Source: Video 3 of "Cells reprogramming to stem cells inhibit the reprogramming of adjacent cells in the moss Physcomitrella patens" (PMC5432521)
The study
The authors use a laser microdissection microscope to kill the cells around chosen cells in gametophore leaf pieces, then film the survivors, alone or in small groups, to study how differentiated leaf cells change fate and whether neighbours matter.

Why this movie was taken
It belongs to the single-cell part of the work. The plant carries GFP driven by the promoter of RM55, a gene expressed in protonemata (the filamentous stage) but not in leaf cells. GFP fluorescence (green) is overlaid on bright field (grey), in one panel. Ablated cells remain visible around the isolated cell. The printed clock gives time after isolation, 0 to 72 h; the paper states 20-min intervals for this type of imaging. Scale bar 20 µm. File order and caption point to this movie, but the paper's other GFP reporter movies have a similar layout and some show pairs of cells, so the identification is not fully certain.

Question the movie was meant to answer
Does a leaf cell without living neighbours switch on a protonema gene, and if so, when relative to any change in its shape or any division?

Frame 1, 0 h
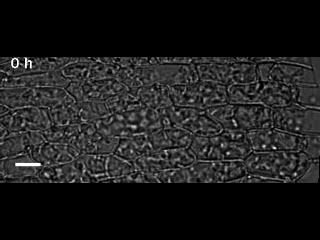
The tissue is a moss leaf blade, a sheet mostly one cell thick in *Physcomitrella*, whose elongated, polygonal cells share walls and are packed with chloroplasts. In an intact leaf these cells have stopped dividing and serve photosynthesis. From other work, cutting a leaf lets some cells re-enter the cell cycle and become chloronema apical cells, stem cells that grow by tip extension and rebuild the filamentous protonema. Neighbours could influence that choice through plasmodesmata, secreted signals or mechanical contact. Here the laser has killed the surrounding cells, which should remove living partners while leaving their walls in place. The RM55 promoter driving GFP then tests whether the survivor adopts protonemal gene expression, and whether it does so before or after it bulges or divides.

At 0 h no cell shows detectable GFP, as expected if leaf identity still holds and the protonema gene is off. The walls still form a continuous mosaic, and no cell protrudes as a tip. Rounded bodies, probably chloroplasts, fill many cells, while a few compartments look emptier. Dead cells can keep their walls and contents, so bright field alone does not reveal which cell is alive; the survivor may be the central one with large rounded bodies, but only later behaviour can confirm that.

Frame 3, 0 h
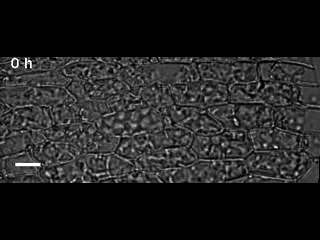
The central cell is now showing itself to be the survivor, because its chloroplasts are moving while those around it are not. Within the hour (the clock still reads 0 h), the large rounded bodies in this cell change their arrangement from one frame to the next. In the surrounding cells, granules and bright spots keep their pattern and shift only slightly with the whole tissue. Sustained organelle rearrangement needs an energised cytoskeleton. In *Physcomitrella*, chloroplasts are known to move along both actin filaments and microtubules, so this cell probably still has working motors and ATP, whereas its neighbours look like fixed remains. A change of focus could alter how the chloroplasts look, but would be unlikely to rearrange them in this one cell alone.

This strengthens the earlier tentative identification. The survivor has no detectable GFP, bulge or new cross wall, so the RM55 promoter shows no activity yet, and the movement demonstrates viability, not a change of fate.

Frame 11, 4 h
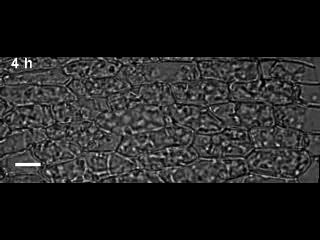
The survivor stays alive and active through the first four hours, but shows no clear sign of a new fate. Its chloroplasts keep changing places while the granules in the ablated neighbours hold essentially the same pattern, which strengthens the case that this cell is the one living cell here. By about 2 h several chloroplasts look flattened and lie along the upper side wall, while others stay rounded in the middle. Moss chloroplasts are known to move to side walls in strong light, so this could be a response to the imaging light or to the injury around the cell; tilting or a change of focus could also flatten their outlines.

From 3 h the cell's end and lower walls stand out more clearly. Slight swelling against neighbours that have lost turgor is possible, but a focus change explains it as well. There is no convincing GFP, tip or new cross wall, so RM55 promoter activity is still undetectable. Any reprogramming under way is not yet reported by this marker.

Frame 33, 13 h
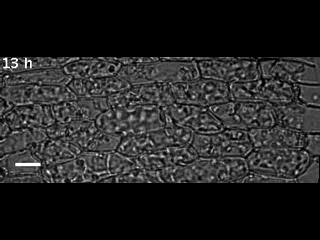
The survivor is still alive and rearranging its interior, but 13 h without living neighbours have not produced a detectable change of fate. Its chloroplasts keep trading positions and changing outline, from rounded to elongated and sometimes lined up along the side walls, while the granules in the ablated cells stay essentially fixed. This shows that intracellular transport continues, and that the cell has survived the isolation.

From about 8 h the cell has a smoother, blunter outline, most clearly at the end that looked tapered at 4 h. The cell may be rounding up as its turgor pushes against neighbours that no longer push back. A slight retraction of the protoplast from its wall, or refocusing, could look similar; the lower wall fades and sharpens repeatedly, which weakens the earlier hint of swelling from 3 h. The cell has not lengthened past its neighbours or formed a cross wall. RM55 promoter activity remains undetectable, so any early reprogramming lies upstream of this reporter or is still too weak to see.

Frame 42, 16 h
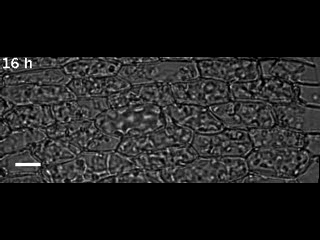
The survivor is still a living leaf cell with no sign yet of protonemal fate, and its interior stays in motion. Its chloroplasts change position and outline from frame to frame around 14 h and rearrange strongly again at about 15 h. From then to 16 h a few hold nearly the same places, two flattened against the upper side wall and one or two in the middle, while others around them keep shifting. The cell as a whole changes about as much from frame to frame as it did in quieter moments earlier, so I see no general slowing of transport. The few steady chloroplasts may be temporarily anchored to cortical actin, but nothing here tests that or links it to reprogramming.

The blunt end persists, but the walls only sharpen and fade with focus, giving no support for continued swelling. No tip or cross wall appears, and RM55 promoter activity remains undetectable. Sixteen hours without living neighbours have therefore not been enough for this reporter to show.

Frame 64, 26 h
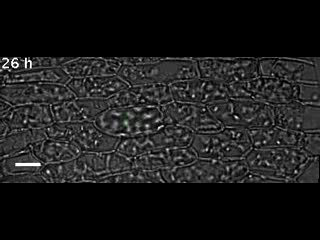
The survivor is probably beginning to switch on the protonema gene, still without living neighbours and before any visible tip growth or division. The first trace of GFP inside this cell comes at 21 to 22 h, too faint to trust alone; at about 23 h it becomes clearer, and it is present in every later frame to 26 h, while the ablated cells show none. Its persistence in one cell argues against flicker, though it is weak enough that later strengthening should confirm it. GFP must be made and fold before it glows, so the RM55 promoter was probably active somewhat earlier.

The signal lies around mid-cell, but it is too faint and coarse to say whether it sits in the nucleus or in cytoplasm around it.

Chloroplasts keep changing places, so the cell begins this change without any pause in its internal transport. The sharper, oval outline at 26 h coincides with a refocus of the whole tissue, so it is not evidence of swelling.

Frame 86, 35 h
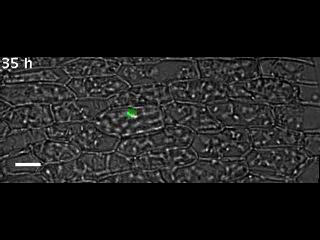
The survivor has now clearly switched on the protonema gene while still undivided, which confirms the tentative call at 23 to 26 h. RM55-driven GFP stays weak to about 30 h, then climbs unevenly from 31 h, with dimmer frames in between, to its strongest level so far at 35 h, and only in this cell. Living neighbours are therefore not needed to activate the promoter. The overall rise probably reflects accumulating GFP, while the ups and downs more likely come from its source moving in and out of focus.

The signal also tightens into a rounded body about 8 µm across. Its size suits a nucleus, so the reporter may be concentrated there. The body shifts about 3 µm from mid-cell to the upper side wall. That may be ordinary nuclear wandering or an early sign of polarity; one small shift cannot tell them apart.

The dead cells beyond that wall keep their pattern, and the survivor's own outline stays closed, so there is no outgrowth yet. No cross wall is visible, so reporter activation precedes both division and any visible change of shape towards a filament.

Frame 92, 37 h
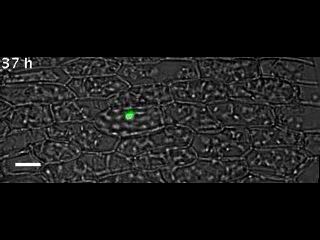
The survivor keeps the protonema gene on and remains one undivided cell. RM55-driven GFP stays strong in the same rounded body, which looks uneven and partly split around 35 to 36 h, then compact and bright by 37 h. Such changes between frames could come from the source turning or moving through focus, so I would not read the brightening as a new burst of promoter activity.

The body also edges about 2 µm back from the upper side wall into the cell. If it is the nucleus, it is still mobile, and there is no settled polarity towards that wall.

The cell has not pushed out of its old outline anywhere: both end walls stay distinct, and the dead neighbours on all sides keep their fixed pattern. Chloroplasts keep rearranging, and no cross wall is visible. The protonema gene has now been on for about 14 h with no accompanying growth, so expression and growth are separate steps in this cell.

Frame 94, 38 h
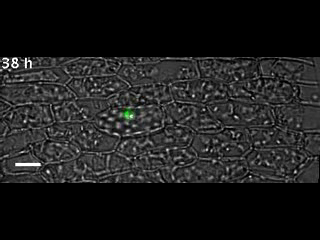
The survivor keeps the protonema gene on and remains one undivided cell, while its interior rearranges once more. At 37 h many of its chloroplasts look like streaks running along the cell. By the next frame, about 25 min later, most appear as rounded, separate bodies, crowded towards the tapered end and around the GFP, leaving the opposite end with fewer distinct ones. The dead tissue stays equally sharp, so the chloroplasts have probably turned or moved in depth. This step is no larger than the rearrangements the cell has made all along, but the new arrangement then holds unusually steady to 38 h.

The RM55-driven GFP stays in nearly the same place, but its compact core becomes patchier, with a small bright granule, perhaps an overlapping chloroplast. If this body is the nucleus, it may be turning or preparing for mitosis, but similar changes around 35 to 36 h reversed. Two separate bodies or a new cross wall would be needed to show division.

The cell's outline and the dead cells around it are unchanged, so there is still no outgrowth.

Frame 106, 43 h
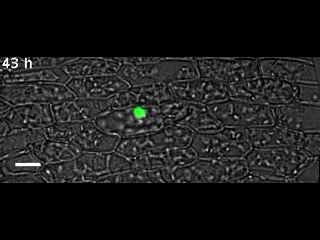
The survivor polarises towards its blunt end and starts to grow out there, with the protonema gene already on and no division seen. At 41 h a small rounded bulge appears just beyond the upper corner of the end wall. By 43 h it has become an outgrowth with a curved leading edge about 20 to 25 µm past that wall, and granules, probably chloroplasts, lie inside it. The dead neighbour's fixed pattern disappears from the wall outward as the edge advances, while the rest of its contents stay put. That is what extension from one end looks like, at very roughly 8 µm per hour, and the cell seems to be pushing into or along the dead neighbour's space.

The RM55-driven GFP body brightens steadily through these hours and from 41 h travels along the upper side wall, ending roughly 8 µm closer to the blunt end. It stays single, so the patchiness at 38 h did not lead to a visible division. If it is the nucleus, it is probably being carried towards the growth site along the cytoskeleton, setting off at about the same time as the bulge.

The tapered end loses most of its distinct chloroplasts, as expected if cytoplasm moves towards a new tip, though defocus may contribute. The upper part of the old end wall is no longer distinct by 43 h. No cross wall is visible.

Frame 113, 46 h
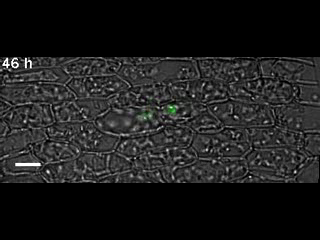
The survivor appears to go through mitosis, about 20 h after RM55-driven GFP was first detected and with no living neighbours. At 43 to 44 h the single GFP body moves another 9 µm or so towards the blunt end. By the next frame, about 25 min later, it has collapsed into a faint haze, and by 45 h two weak bodies appear. Focus loss alone would not produce two. The likely reading is that the reporter is concentrated in the nucleus, spilled out when the nuclear envelope broke down, and is being re-imported into two daughter nuclei. The dimming therefore need not mean the promoter shut off.

One body lies inside the original cell, the other just past its old end wall, inside the new outgrowth, so the division straddles its neck. The inner body then drifts back towards that end, narrowing the gap from about 28 to 20 µm. The outer one is brighter by 46 h, perhaps only through focus.

The outgrowth's leading edge, which had advanced steadily since 41 h, now stays about 25 µm past the old wall, so extension seems to pause or slow sharply while the nucleus divides. A new cross wall is not resolved, so completed cytokinesis remains an inference.

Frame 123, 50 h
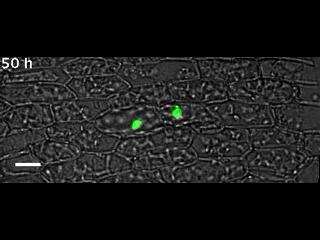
The survivor now looks like two daughter cells with re-formed nuclei, which strengthens the mitosis reading. Between 46 and 47 h the two faint GFP hazes condense into compact, bright bodies, and both stay bright to 50 h while the dead tissue shows none. This fits GFP being re-imported as nuclear envelopes close, with new synthesis perhaps adding to it. Both daughters carry the RM55 reporter, but inherited GFP could account for part of that, so the promoter need not be equally active in each.

The bodies separate from about 20 to 33 µm, mostly by 48 h. The inner one retreats some 10 µm into the original cell, reversing the drift seen at 46 h, while the outer one advances about 4 µm. In protonemata, KCH kinesins help position nuclei (PMC8298521), and related motors may be acting here.

From about 46 to 47 h an oblique line spans the neck of the outgrowth, where the old end wall had lost its distinct upper part. It may be a new cross wall, though a remnant of the old wall coming back into focus is possible. The outgrowth's leading edge creeps only a few micrometres, to roughly 30 µm past the old wall by 50 h, so growth stays slow while the daughters separate.

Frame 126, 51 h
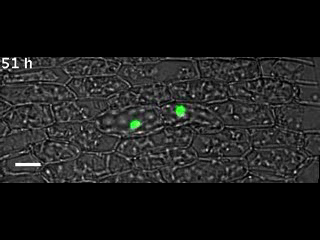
The outer daughter resumes growing at its tip. Within about an hour the fixed contents of the dead neighbour disappear over roughly another 10 µm, so living cell now reaches some 40 µm past the old end wall, with bright chloroplast-like granules along its flanks. At the same time the neighbour's slanting far wall, straight until 50 h, takes on a smooth, rounded contour about 45 to 50 µm out, as if the advancing cell were starting to press on it. The outer cell therefore appears to be filling the dead neighbour's space from one end to the other; a focus change would not erase this one cell's contents and leave the dead tissue around it unchanged.

The outer GFP body, presumably the nucleus, follows towards the tip by about 3 µm, while the inner one drifts slightly the other way, widening their separation from about 33 to 38 µm. In protonemal apical cells the nucleus trails the advancing tip, so this fits. Both bodies stay bright, so both daughters retain RM55-driven GFP. The boundary between them persists, still not certain to include a new cross wall.

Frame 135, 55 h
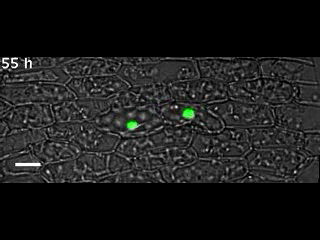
The outer daughter finishes growing into the dead neighbour's space and is stopped at its far end. Living contents reach the neighbour's far wall, just under 50 µm from the old end wall, by about 53 h. The wall, once straight and slanting, is by 55 h a smooth, blunt dome, as expected if turgor of the new cell presses against it. After that the end advances no more than a micrometre or two. From the first bulge at 41 h the outgrowth has thus covered nearly 50 µm in about 12 h, with a slow phase around mitosis.

The two daughters keep polarising apart. The outer GFP body, presumably the nucleus, moves a further 6 µm or so towards the rounded end, while the inner one drifts about 2 to 3 µm the other way, widening their separation from about 38 to 45 µm. The shift is gradual, as expected of nuclei being positioned along the cytoskeleton after division. Both stay bright, so both daughters retain RM55-driven GFP.

Behind the outer nucleus, a clearer region edged by granules opens up, perhaps a basal vacuole. Its curved rear edge, beside the old end wall, could be a new cross wall, still unproven.

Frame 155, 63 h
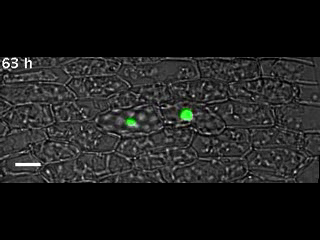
The two daughters stop separating, both still carrying RM55-driven GFP. The gap between their GFP bodies, presumably nuclei, stays at about 44 to 47 µm. After 60 h the outer one edges back roughly 2 µm, and by 63 h the inner one moves 2 to 3 µm off the side wall towards the middle of its cell, so nuclear positioning is probably near its end.

The outer cell's far end does not advance in these eight hours. It had already filled the dead neighbour's space, so the simplest reading is that the neighbour's far wall holds it back; loss of the drive to grow, or growth in depth, remain possible. Granules, perhaps chloroplasts, become visible in its previously clear end, while the clear region behind its nucleus persists.

The outer GFP body grows to about 9 to 10 µm across while the inner one shrinks slightly. The outer nucleus may be enlarging, as nuclei do before division, or its promoter may be more active; focus could contribute. The inner cell now has a sharper closed outline and a continuous boundary facing its sister. That supports completed cytokinesis, although the old end wall could still account for it.

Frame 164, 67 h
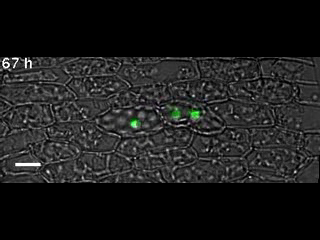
The outer daughter goes through mitosis, about 20 h after the first division, while its inner sister does not. Its large RM55-driven GFP body stays compact until 64 h, then by the next frame, about 25 min later, has spread into a faint haze some 25 µm wide. Two weak patches emerge by 66 h, about 22 µm apart, then tighten and draw together to about 15 µm by 67 h, as the first pair of nuclei also did. The inner GFP body stays bright and compact throughout, so a general focus or illumination change is unlikely. This repeat supports nuclear concentration of GFP, its release at envelope breakdown and re-import into daughter nuclei. The outer nucleus's earlier enlargement probably reflected preparation for this division.

A thin line appears between the patches already at 65 h, within the haze, and at 65 to 66 h spans most of the cell's width. Its place and timing fit a cell plate forming between the daughter nuclei, though no wall or membrane marker proves it.

Division of the outer cell alone resembles protonemal apical-cell behaviour, suggesting stem-cell-like asymmetry. Its far end stays against the dead neighbour's end wall, so it divides without extending further.

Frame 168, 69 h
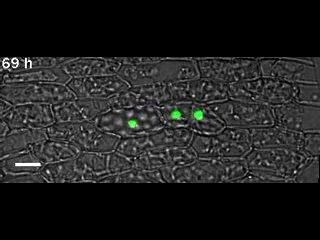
The outer cell is completing its second mitosis, leaving three apparent nuclei descended from one isolated leaf cell. Its two GFP patches become compact, evenly bright bodies, mostly by 68 h. The one nearer the inner sister starts dimmer and catches up. The inner sister's GFP stays bright throughout, so this looks like re-import into re-forming nuclei, perhaps with some new synthesis, rather than a change in illumination.

The new pair moves apart only slightly, from about 15 to 17 or 18 µm, far less than after the first division. The inner nucleus drifts about 2 µm the other way. All three retain RM55-driven GFP, though inheritance alone could explain part of it in the newest pair.

By 69 h a thin transverse line still lies between the new nuclei, close beside the outer one, with fine streaks that may be cytoplasmic strands. It is in about the place of the line seen during mitosis and is probably a young cross wall, though not sharp along its whole length. The far end still rests at the dead neighbour's end wall and does not advance.

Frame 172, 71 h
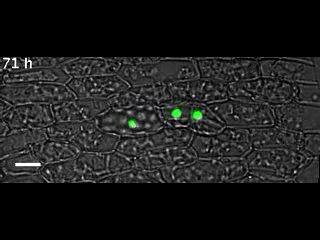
The isolated cell's descendants have entered a quiet phase after mitosis, with three apparent nuclei and no further division. All three GFP bodies stay compact and bright, so the cells retain the RM55 reporter, although stable GFP alone could explain this without continued promoter activity. The newest pair stays about 16 to 18 µm apart, and the inner sister's nucleus makes only a brief excursion of a couple of micrometres and comes back. Chloroplasts in that sister still shift, so it remains alive while not dividing.

The thin line between the newest nuclei, close beside the outer one, keeps its place throughout. That persistence makes a young cross wall more likely than a passing cytoplasmic strand, though it is still not sharp along its whole length. The outer cell's far end does not advance, which is expected while the dead neighbour's end wall confines it and does not by itself mean that the cell has lost the ability to grow at its tip.

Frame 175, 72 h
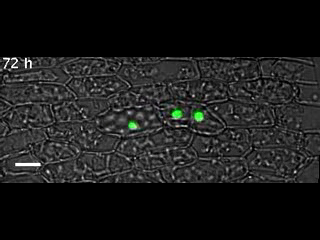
The three descendants of the isolated leaf cell remain in interphase as the movie ends. Their GFP bodies, presumably nuclei, stay compact and bright, with the newest pair still about 17 µm apart. The inner sister's nucleus shifts only about a micrometre towards its lower side wall, within its earlier wandering, while its chloroplasts keep changing places, so it is alive but has not divided again. The thin line between the newest nuclei holds its position, consistent with a young cross wall, and the outer cell's far end stays at the dead neighbour's end wall.

Over 72 h, then, this cell activated the RM55 promoter without living neighbours: GFP was detectable by about 23 h, before the outgrowth began at 41 h and before the first mitosis near 44 h. Protonemal gene expression therefore preceded visible outgrowth and division here, though that order does not show that it caused them. The outgrowth extended nearly 50 µm through the dead neighbour's space between 41 and 53 h, and only the cell it formed divided again. In cut leaves, leaf cells that grow at the tip behave as chloronema apical stem cells (PMC5290140), and this cell fits that description, although confinement hid whether its tip could have gone on growing.

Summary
A differentiated moss leaf cell, left alone when the laser killed its neighbours, switched on a protonema gene, grew out into a dead neighbour's space and divided. Moving chloroplasts, against fixed granules in the dead cells, identified it as the survivor. RM55-driven GFP was undetectable at first, faint at about 23 h, rose unevenly from 31 h and kept strengthening to 43 h. It gathered in one rounded body, probably the nucleus. At 41 h a bulge appeared at the blunt end, and this body moved towards it. By 43 to 44 h the outgrowth reached about 25 µm past the old end wall. Near 44 h the GFP body dispersed into haze and reappeared as two, as expected if the nuclear envelope broke down and re-formed. Growth slowed during this division, then resumed, and by about 53 h the outer daughter had filled the dead neighbour's length, nearly 50 µm, and stopped at its far wall. Between 64 and 67 h only the outer daughter repeated the nuclear cycle. Three apparent nuclei, all with GFP, remained at 72 h. New cross walls are likely but not proven.

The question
For this one cell, the movie answers the activation question clearly: a leaf cell without living neighbours did switch on the RM55 promoter. GFP is absent at 0 h, faint by 23 to 26 h, and strong at 43 h in one undivided cell, while dead cells show none. Activation preceded the visible outgrowth at 41 h by about 18 h and the first mitosis near 44 h by about 20 h; the 63 and 72 h frames show the later descendants. Two limits remain on shape: the ambiguous rounding from about 8 h came before GFP, and growth in depth could be missed. Order does not show cause, and signals from neighbours before or during ablation are not excluded.

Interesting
1. The outer daughter fills the dead neighbour's outline and stops at its far end, which bulges outward. I am fairly sure that it advanced from the old wall outward and was confined there, less sure whether it ran inside the empty wall or over it. In the study's RM55 movie of cell pairs, a similar outgrowth passes the leaf margin and ends in a free rounded tip, so the stop here is probably mechanical. Confocal stacks with wall and membrane dyes could decide, as could cutting open the neighbour's far wall.

2. Only the outer daughter divided again, about 20 h after the first mitosis, which resembles a chloronemal apical cell beside a quieter sister. The study's single-cell RM09 movie shows the same order. The division is fairly certain, the stem-cell identity less so, because the sister could simply be slower. Longer filming with cell-cycle and apical-cell reporters would test this.

3. The nucleus, if the GFP body is one, moved some 16 µm towards the blunt end before mitosis, starting at about the time the bulge appeared, and extension slowed sharply while it divided. Polarity was therefore set before division. I am fairly sure of the movement, unsure of its cause and of any link between mitosis and the slowing. A nuclear marker, tubulin and actin reporters, and drugs against each filament system would help.

